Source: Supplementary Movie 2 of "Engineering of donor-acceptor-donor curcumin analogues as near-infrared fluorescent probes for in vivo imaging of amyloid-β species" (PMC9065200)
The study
The authors synthesise a series of near-infrared dyes designed to be dim in water and brighter when bound to amyloid-β (the peptide that accumulates in Alzheimer's disease), and test them in solution, on brain slices and in living mice, both APP/PS1 transgenic Alzheimer's-model mice and wild-type mice.

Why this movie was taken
It is the wild-type control, age-matched (14 months) to an APP/PS1 mouse filmed in the same way. The anaesthetised mouse has a surgically thinned skull window. One dye, probe 9 (1.0 mg/kg), is injected intravenously as a bolus at time 0 during acquisition. Single greyscale panel: brightness is probe fluorescence (excitation 615 nm), seen from above with an upright epifluorescence microscope and 4× water-immersion objective. One frame every 5 s for 20 min; the printed clock reads hours:minutes:seconds. No scale bar is visible in the first or last frame.

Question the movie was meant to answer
After injection, where and when does probe fluorescence appear in the brain of a mouse without the Alzheimer's transgenes, and how does it change over time?

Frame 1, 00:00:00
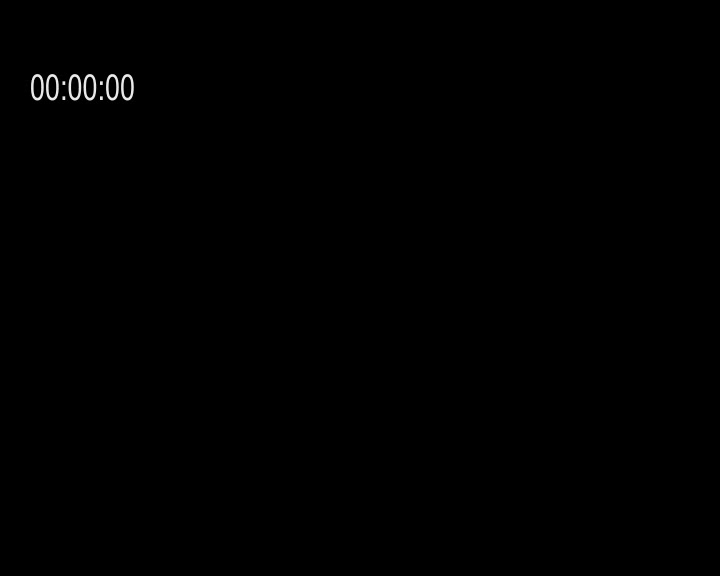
The system is the cortical surface of a living, aged wild-type mouse, seen through thinned bone: pial arteries and veins in the meninges, the capillary bed they feed and drain, and the neurons and glia beneath. Endothelial cells sealed by tight junctions, backed by pericytes and astrocyte endfeet, form the blood-brain barrier, which small lipophilic molecules can cross but most plasma proteins cannot. A dye injected into a vein normally reaches the brain via the heart and lungs within seconds, so the vessels should fill first, and any passage into tissue should follow more slowly. Probe 9 brightens when it binds amyloid-β, but dyes of this kind often also brighten on albumin or in lipid, so plasma signal would not by itself mean amyloid. Wild-type mice make their own amyloid-β but, in other work, do not normally build plaques even at this age. This animal therefore tests how much signal comes from circulation, barrier crossing and nonspecific binding alone.

At time 0 the cortex shows no detectable fluorescence, in vessels or tissue, even in the close-up. The bolus has probably not yet reached the brain, and native autofluorescence lies below the display threshold, so anatomy cannot yet be read.

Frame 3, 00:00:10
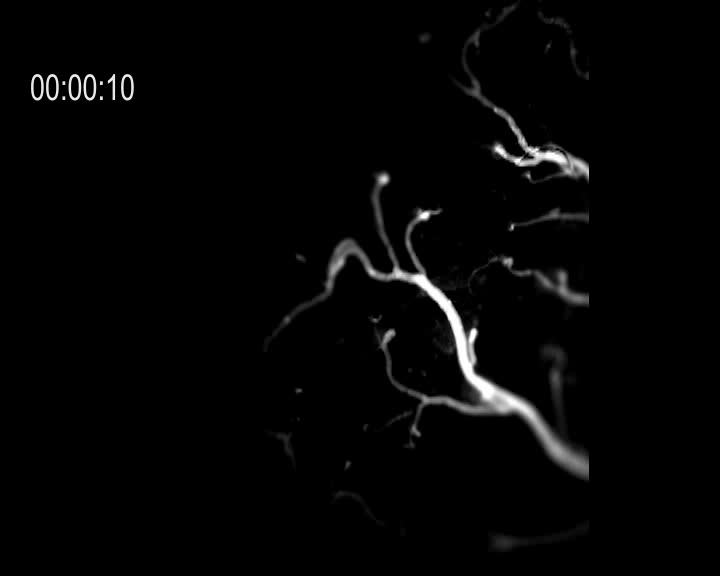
The bolus has now reached the brain, and probe 9 is filling the vessel lumens. Within 10 s several separate branching trees light up: a thick trunk that tapers into winding branches across the middle of the window, a second group beyond it, and a few short vessels entering from the same margin. The tissue between stays dark. These are most likely pial arteries: blood from the heart reaches them first, and no draining network is yet evident. Several branches stop abruptly at bright tips, probably where penetrating arterioles dive into the cortex and are seen end-on, so light adds up along a longer column of dyed blood.

The probe is clearly bright in blood in an animal not expected to have plaques. It is probably fluorescing on albumin or lipoproteins, since albumin binding is a common source of unspecific signal from near-infrared dyes (PMC7099068), and its high first-pass concentration adds to the signal. Brightness here is therefore not evidence of amyloid. The blood-brain barrier has had little time to let dye through, and no tissue signal rises above the display threshold. Unlit areas may be vessels not yet filled or cortex outside the clear window.

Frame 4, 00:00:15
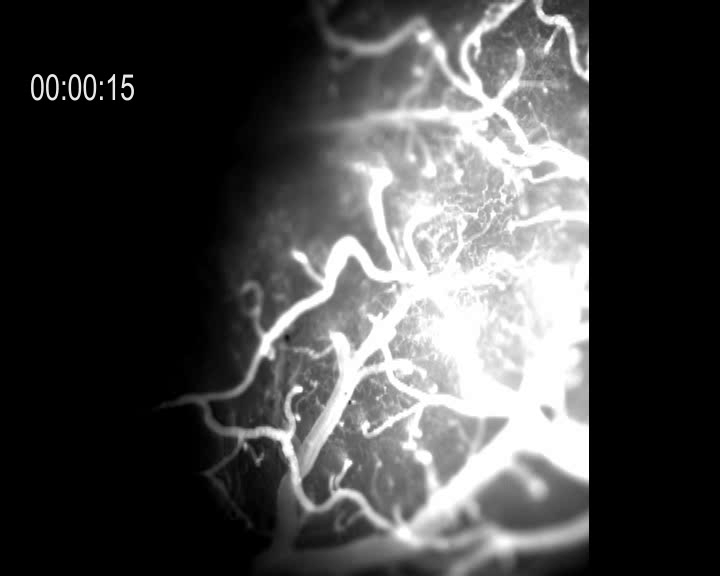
Dyed blood has now crossed the capillary bed and is entering the veins. A wide, straight vessel that was dark 5 s ago now runs beneath or across the arterial tree toward a larger trunk, and faint lengthwise streaks inside it suggest streams from different tributaries flowing side by side before mixing. This arterial-then-venous order supports the earlier artery identification, and the short delay fits the rapid transit known for mouse cortex.

The arteries have brightened and filled further outward. One branch now seems to join a neighbouring tree through a winding link, probably a leptomeningeal collateral.

Between the large vessels, a fine mesh has appeared, probably capillaries, though some tortuous vessels could be meningeal. The surrounding haze is likely mostly blood in deeper, out-of-focus vessels plus scattered light. Some lipophilic probe may already be crossing the blood-brain barrier, but saturation prevents separating tissue uptake from plasma signal.

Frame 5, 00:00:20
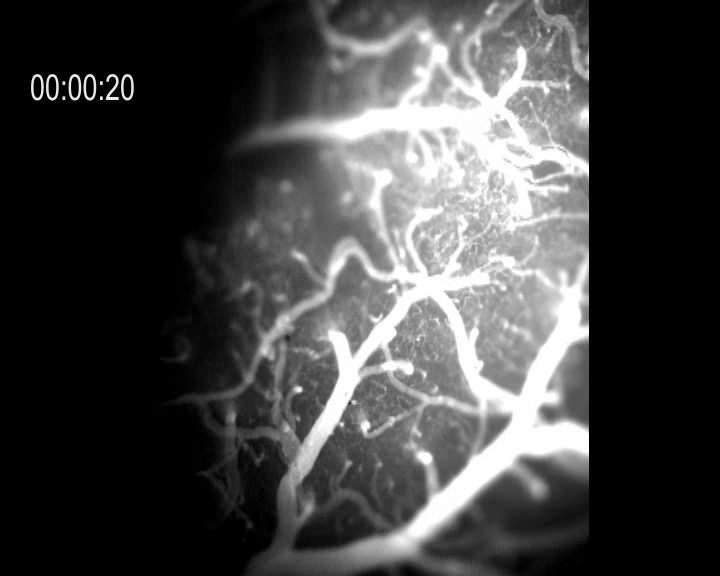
The crest of the bolus has moved from arteries into veins. In 5 s the winding arterial branches have dimmed from saturation to grey, while the straight draining vessel and the broad trunks it joins are now saturated, as is a wide vessel across the upper cortex. Narrower late-filling vessels have also appeared beside the dimming arteries, probably venules. Arterial blood behind the crest carries less probe 9, probably because the dose is mixing into the whole blood volume and other organs are taking some up.

The lengthwise streaks are now largely lost, through a more even dye supply from the tributaries or simply saturation.

The glare over the central cortex has receded, exposing a fine capillary-like mesh, so much of that haze was transient blood signal and scattered light rather than retained dye. Some barrier crossing remains possible.

One correction: several bright blunt tips join the veins, so these are probably ascending venules seen end-on; not all such tips are penetrating arterioles.

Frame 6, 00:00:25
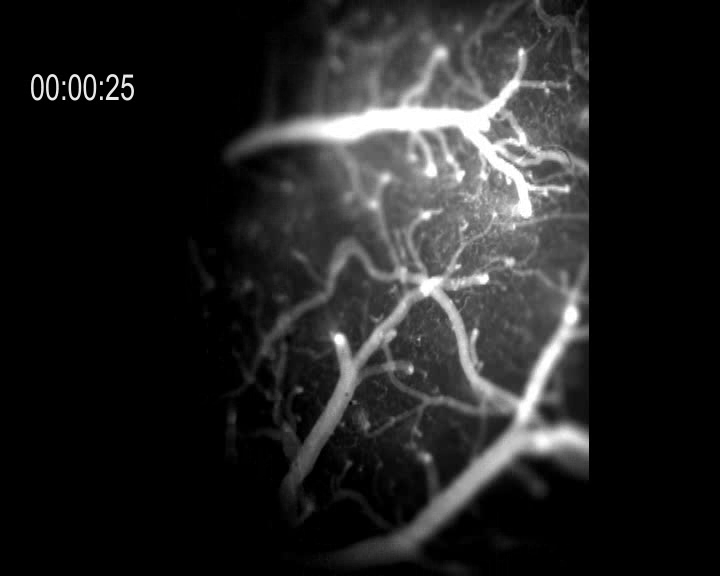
The crest of the bolus is now washing out of the veins. Over 5 s the straight draining vein and the lower trunk it joins have fallen from saturation to grey, nearing the level of the already dimmed arteries, as expected when probe 9 mixes into the whole blood volume.

Washout is uneven. The wide upper vein stays saturated and the tissue by its tributaries remains brighter, so that territory probably has a longer transit time or received its dye later. Several ascending venules also keep bright tips where they join dimmer veins; their end-on view adds light, but they may also be draining late-arriving blood from deeper cortex.

The capillary mesh and the haze between vessels have faded along with the blood. Most of that signal was therefore intravascular or scattered from vessels, with no obvious tissue retention after this first pass. A small amount of probe could still have crossed the blood-brain barrier and be too dim to see.

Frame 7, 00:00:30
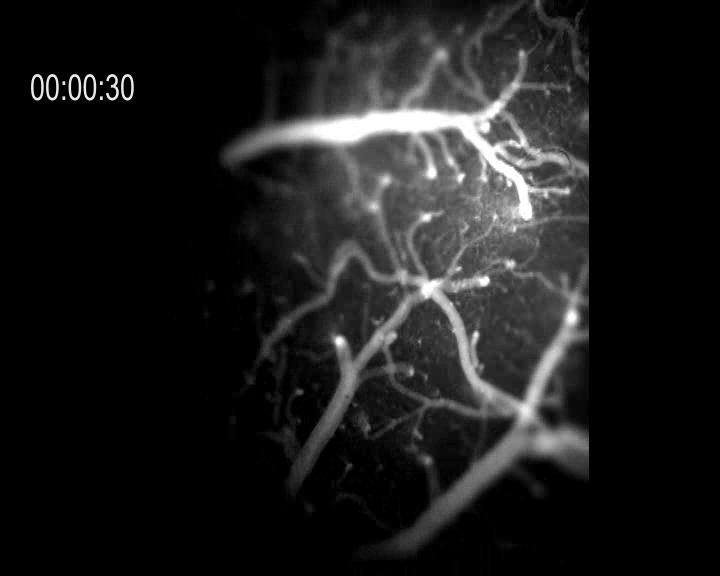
The first-pass bolus is still clearing from the veins, and the blood is approaching a more even dye level. The straight draining vein, the lower trunk and the wide vessel joining it have all dimmed further, so the trunk now looks no brighter than the arteries. The arteries changed much less over these 5 s. This fits probe 9 nearing uniform mixing in the blood, with slower removal by other organs probably taking over.

The territory of the upper vein is now catching up. One of its tributaries has dropped out of saturation, and the tissue beside it has darkened, which supports delayed washout there. The trunk and another tributary stay saturated, so their thickness or clearer overlying bone may also contribute.

Fine vessels near the lower margin have faded from view, probably because their dye fell below the display threshold rather than because flow stopped. Tissue between vessels keeps dimming, with no plaque-like spots or visible accumulation of dye outside the vessels.

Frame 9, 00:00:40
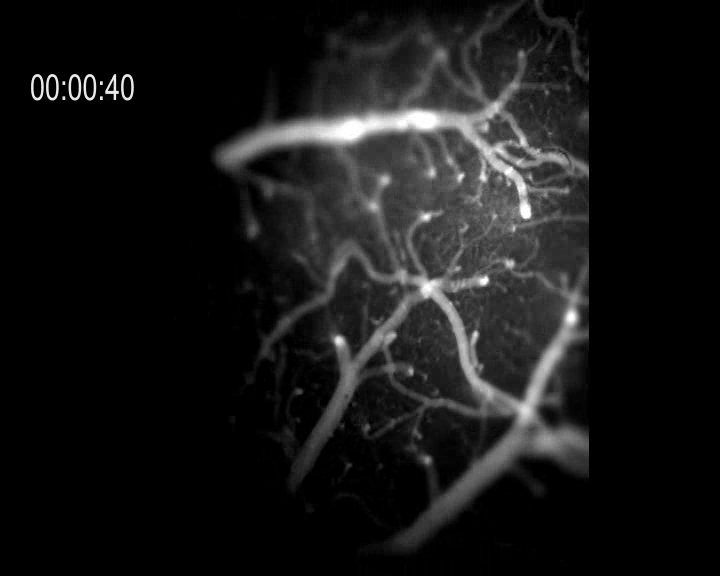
The late-draining territory of the upper vein is now washing out, while the rest of the cortex goes on dimming more slowly. Dye-poor blood reached the tributaries and the near end of the trunk first, and by 40 s only two main trunk segments and one tributary tip remain broadly saturated. The trunk's far end, in contrast, was still brightening until about 40 s. This suggests flow from those tributaries along the trunk. The trunk's decline supports slow transit as a main cause of its earlier brightness; the remaining patches could be late inflow from side venules or thicker lumen.

Beside the trunk's far end, blunt-tipped branches barely visible at 30 s have brightened while most vessels dimmed. They are probably very late-filling venules or slower meningeal vessels, although a small focus change could also help reveal them.

The arteries and lower veins lost only about a tenth of their signal over these 10 s, much less than during the first washout, as expected while probe 9 finishes mixing through the blood. The capillary mesh and tissue haze near the upper vein faded further with the blood, with no plaque-like spots or visible leakage.

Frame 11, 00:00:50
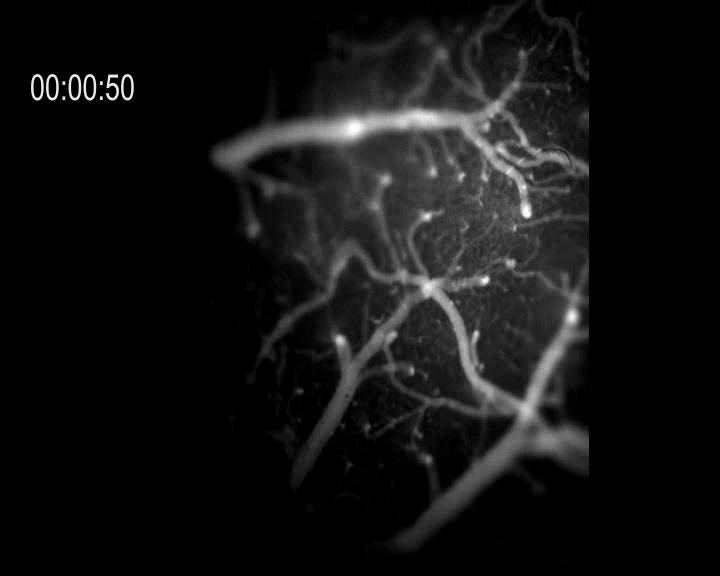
The upper vein is finishing its delayed washout, bringing that territory closer to the blood level of probe 9 elsewhere. Of its two saturated patches, the one nearer the tributaries has almost merged with the dimming trunk, while the other has shrunk to a small bright spot. Both stayed in place despite presumably continuous flow, so they were not a plug of dye drifting downstream. They more likely mark side venules delivering late, dye-rich blood or places where the lumen is deeper; saturation makes these hard to separate.

The arteries lost about a further tenth of their signal in these 10 s, and the lower veins slightly more, so mixing and the tail of the first pass are still running their course. A faint vessel between the upper trunk and the central arterial branches has nearly disappeared, but the softer outlines there suggest a small focus shift rather than lost flow.

The tissue around the upper vein darkened with the blood, again without plaque-like spots or visible leakage. Slight barrier crossing could still be hidden by the remaining haze.

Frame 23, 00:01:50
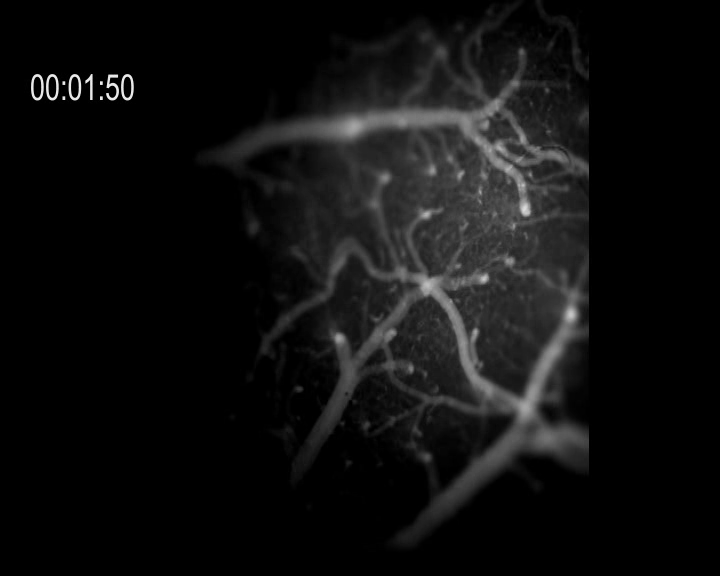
Probe 9 has moved from first-pass washout into slow decline, with circulating blood now close to evenly mixed. The upper vein lost its remaining saturation within about 10 s and then kept dimming, while the arteries and lower veins nearly stopped dimming between about 01:00 and 01:25 before falling again. Removal by liver and other organs, or loss into tissues, probably drives the slower phase, although photobleaching could contribute. The pause could reflect late dye returning from slower beds or a small movement of the cortex; the vessels alone do not show which.

The upper trunk's fixed bright spot and the venules' bright tips persist, though dimmer. With the dye nearly mixed, this favours a deeper lumen or end-on view over late dye-rich inflow. The late-filling branches at the trunk's far end have faded, consistent with delayed washout, but their softer outlines mean a focus shift may contribute.

Tissue haze on the better-exposed side falls until about 01:00, then rises by a tenth or so during the same pause, as fine outlines soften. That timing fits altered focus and scattered light at least as well as probe crossing the blood-brain barrier, which remains possible. Most fine specks there resemble capillary segments, and none establishes an amyloid deposit; one below the upper vein has brightened by about a fifth while blood dimmed.

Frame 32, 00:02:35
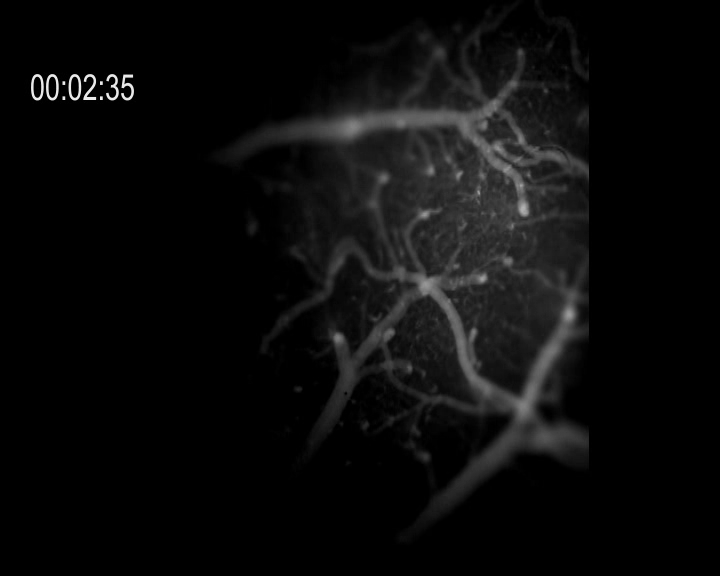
Circulating probe 9 is still clearing slowly. The arterial trunk, the veins and the venule tips each lose about a fifth of their signal over these 45 s, with no second wave and no territory lagging behind. Blood on both sides of the capillary bed therefore seems to share one falling dye level, as expected when liver and other organs remove dye from a mixed pool. Escape into body tissues or photobleaching could add to the decline. The main vessels show no clear change in width, so constriction is an unlikely cause. Thin vessels and those near the window margins fade proportionally faster, and their ends seem shorter, probably because their weak signal is dropping below the display threshold.

The haze between vessels falls by about a quarter, at least as fast as the blood. This argues that most of it is blood signal and scattered light, and weakens the earlier hint of tissue uptake. Slight blood-brain barrier crossing could still be masked by the falling blood signal. The fine specks keep their positions and do not brighten, so they still fit capillary segments better than dye accumulating on deposits.

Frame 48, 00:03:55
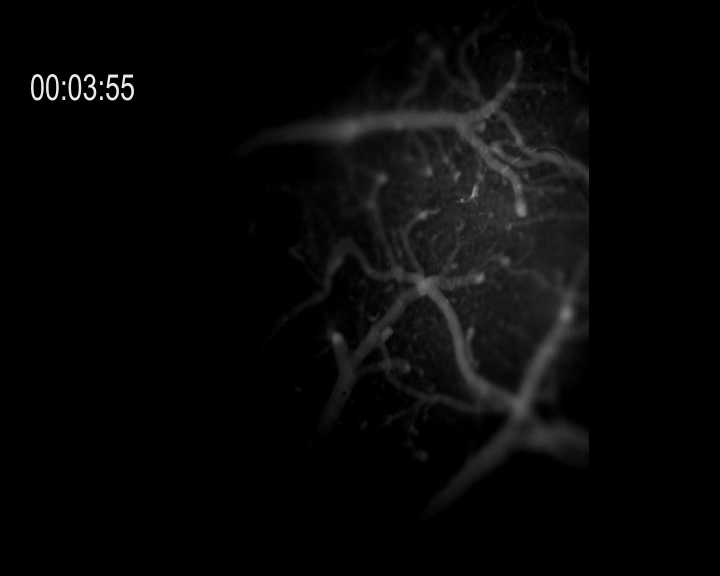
One small structure in the cortex or meninges brightens while the blood loses probe 9. Below the upper vein, at the end of a thin beaded vessel, an already visible speck becomes a sharp, branched figure by about 03:15 and then stays bright, its total light above the surrounding tissue nearly doubling. Arteries, veins and venule tips dim throughout, so plasma dye alone cannot explain it. The cortex also slips slightly sideways around 03:00, during the rise, so a change of focus could supply part of it. The rise begins before that slip, and neighbouring vessels do not brighten, so focus may not be the whole story. If probe is being retained, candidates are a process-bearing cell such as a perivascular macrophage, a vessel wall, or a short capillary with stalled flow. A focal leak is possible, but there is no spreading halo. The branched shape does not suggest a plaque, and vascular amyloid cannot be tested here.

Elsewhere the haze does not rise, so widespread barrier crossing remains unsupported, while slow clearance continues.

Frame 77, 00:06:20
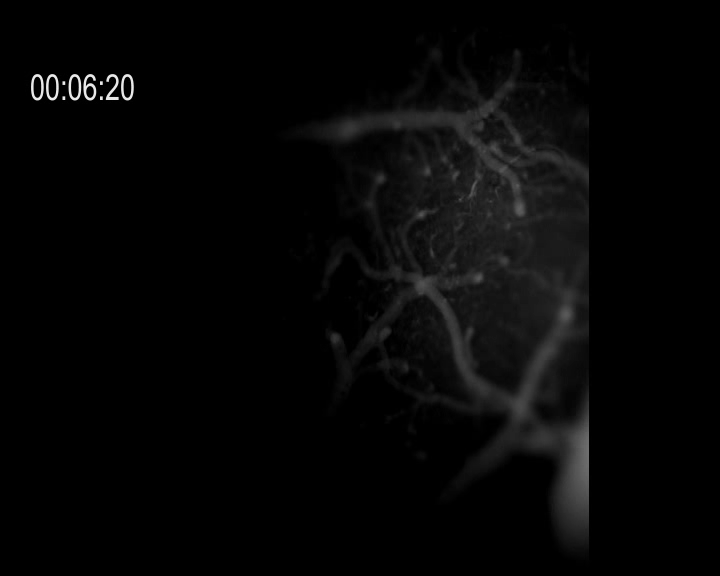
Circulating probe 9 keeps clearing slowly: arteries, veins and venule tips dim together, and the peripheral vessel ends fade below the display threshold with no obvious narrowing.

The branched figure below the upper vein now loses signal too, and faster than the blood, although its outline remains. This weakens the earlier case for stable local retention. Nearby curved, capillary-like segments look sharper, so a small focus shift may have helped reveal it. Probe in a slow capillary, a vessel wall or a cell remains possible.

A new signal enters at the window margin around 05:55, where the lower venous trunk leaves the view and the main arterial trunk enters it. It expands within 25 s, becoming brighter than the vessels. Its smooth, blurred front covers these vessels rather than following their branches, so it is probably dyed blood or plasma seeping from cut bone, meninges or scalp and pooling above the focal plane. A rupture of either trunk, or an object drifting into the immersion water, cannot be excluded. It does not resemble amyloid binding or diffuse barrier crossing. Only the cortex beside it gains a little light as it arrives, probably glare; elsewhere the haze does not rise.

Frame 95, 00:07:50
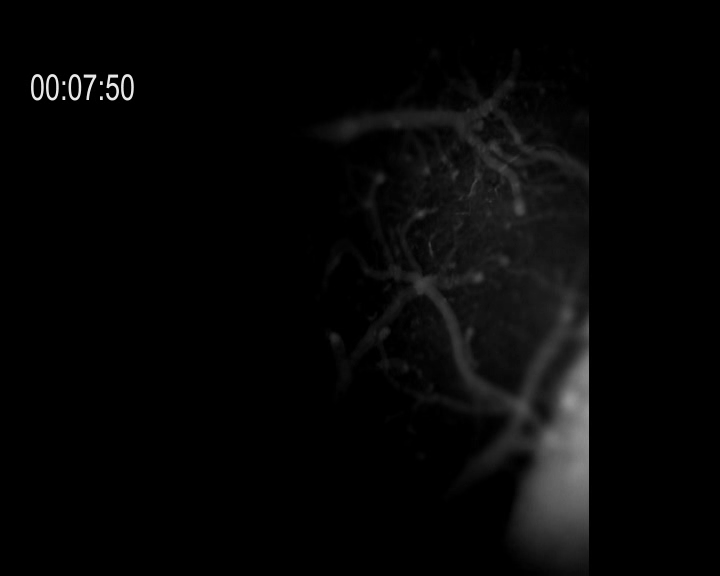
Fluorescent material keeps spreading over the end of the lower venous trunk, while the cortical circulation goes on losing probe 9. The front advances quickly until about 07:05 and then slows, with brighter patches emerging inside it by the end of the interval. Its rounded edge crosses vessel paths and hides the trunk, which still fits dyed blood or plasma pooling above the cortex. The mass is brighter than the blood now circulating, so it is probably thick, or leaked when plasma held more dye; displaced tissue or clot could look similar. The straight draining vein, clear of the mass, dims by about a fifth, much like the arterial trunk. The vessels next to the mass cannot be judged, because its glare holds up their signal, so a local rupture is neither supported nor excluded.

Away from the mass, vessels and haze fade together, with no sign of widespread barrier leakage or plaque labelling. The branched figure fades faster than the surrounding blood, which argues against lasting retention there. A curved, capillary-like segment above the central vessel crossing sharpens by about 06:45 and stays distinct while blood dims; a small focus change or slow flow in that capillary could explain it.

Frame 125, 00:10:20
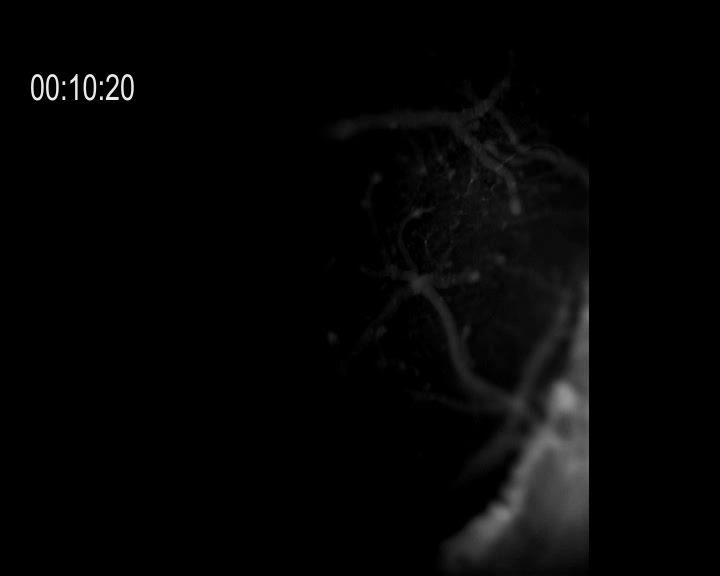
The material over the end of the lower venous trunk is changing from a smooth pool into a structured mass, while the cortical circulation goes on losing probe 9. A bright knob beside the trunk enlarges first. By about 08:40 a bright rim forms along the front, then lengthens past the trunk and becomes lumpy by 09:55, as the interior dims. After that the front barely moves. This would fit leaked blood clotting, with dyed plasma protein or cells concentrating at the edge, but that is a guess: dyed fluid wetting a bone or scalp edge, or displaced tissue, could look similar. The cortex itself slips slightly sideways while the rim takes shape, so some mechanical shift is plausible. The lumps make a purely liquid pool less likely.

Arteries, veins and venule tips still dim together. The main arterial trunk keeps its width, while the straight draining vein thins and breaks up, most likely because its weak edges cross the display threshold; the outermost arterial branches are lost the same way. The branched figure below the upper vein fades too, so any local retention is not growing. Away from the mass, the haze does not rise, so broad barrier crossing remains unsupported.

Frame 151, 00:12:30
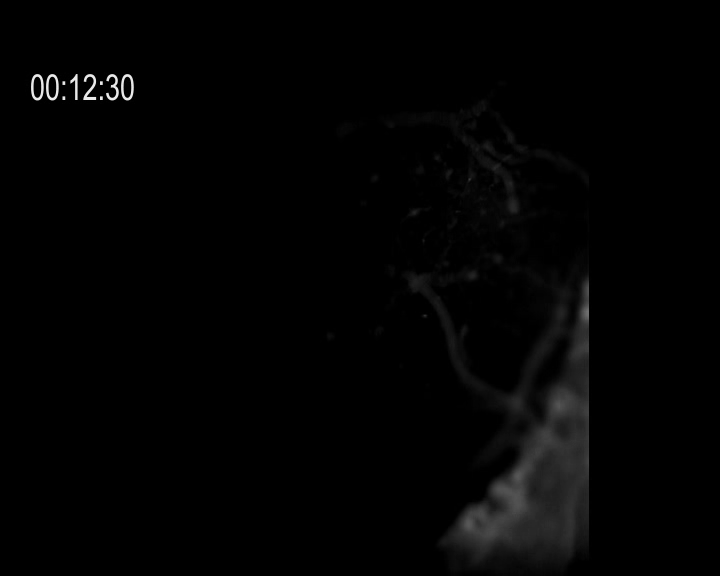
Circulating probe 9 is still falling, and blood in the fine vessels is nearing the display threshold. The winding arterial loop, the outer branches and almost all of the straight draining vein have vanished. The thick arterial trunk, the vein that crosses it and the end-on venule tips remain visible, as expected if a deeper blood column, seen through the better-exposed part of the window, holds signal longest.

The mass over the lower trunk has stopped advancing and dims too. Its bright rim fades and breaks into folded lumps, starting with a dark notch near its lower end around 11:05. This would fit a shrinking clot or settling tissue with little fresh dye arriving. The liver cannot readily clear stationary material, so its dimming probably reflects photobleaching or loss into the immersion water.

A pinpoint beside the upper stretch of the arterial trunk emerges around 11:20 and strengthens while blood dims. The cortex has just moved slightly sideways, so a change of focus may have brought it into view. Local probe uptake by a cell or vessel wall is also possible, as is a stalled capillary or debris; one spot does not establish amyloid. Tissue haze keeps falling, giving no sign of broad retention.

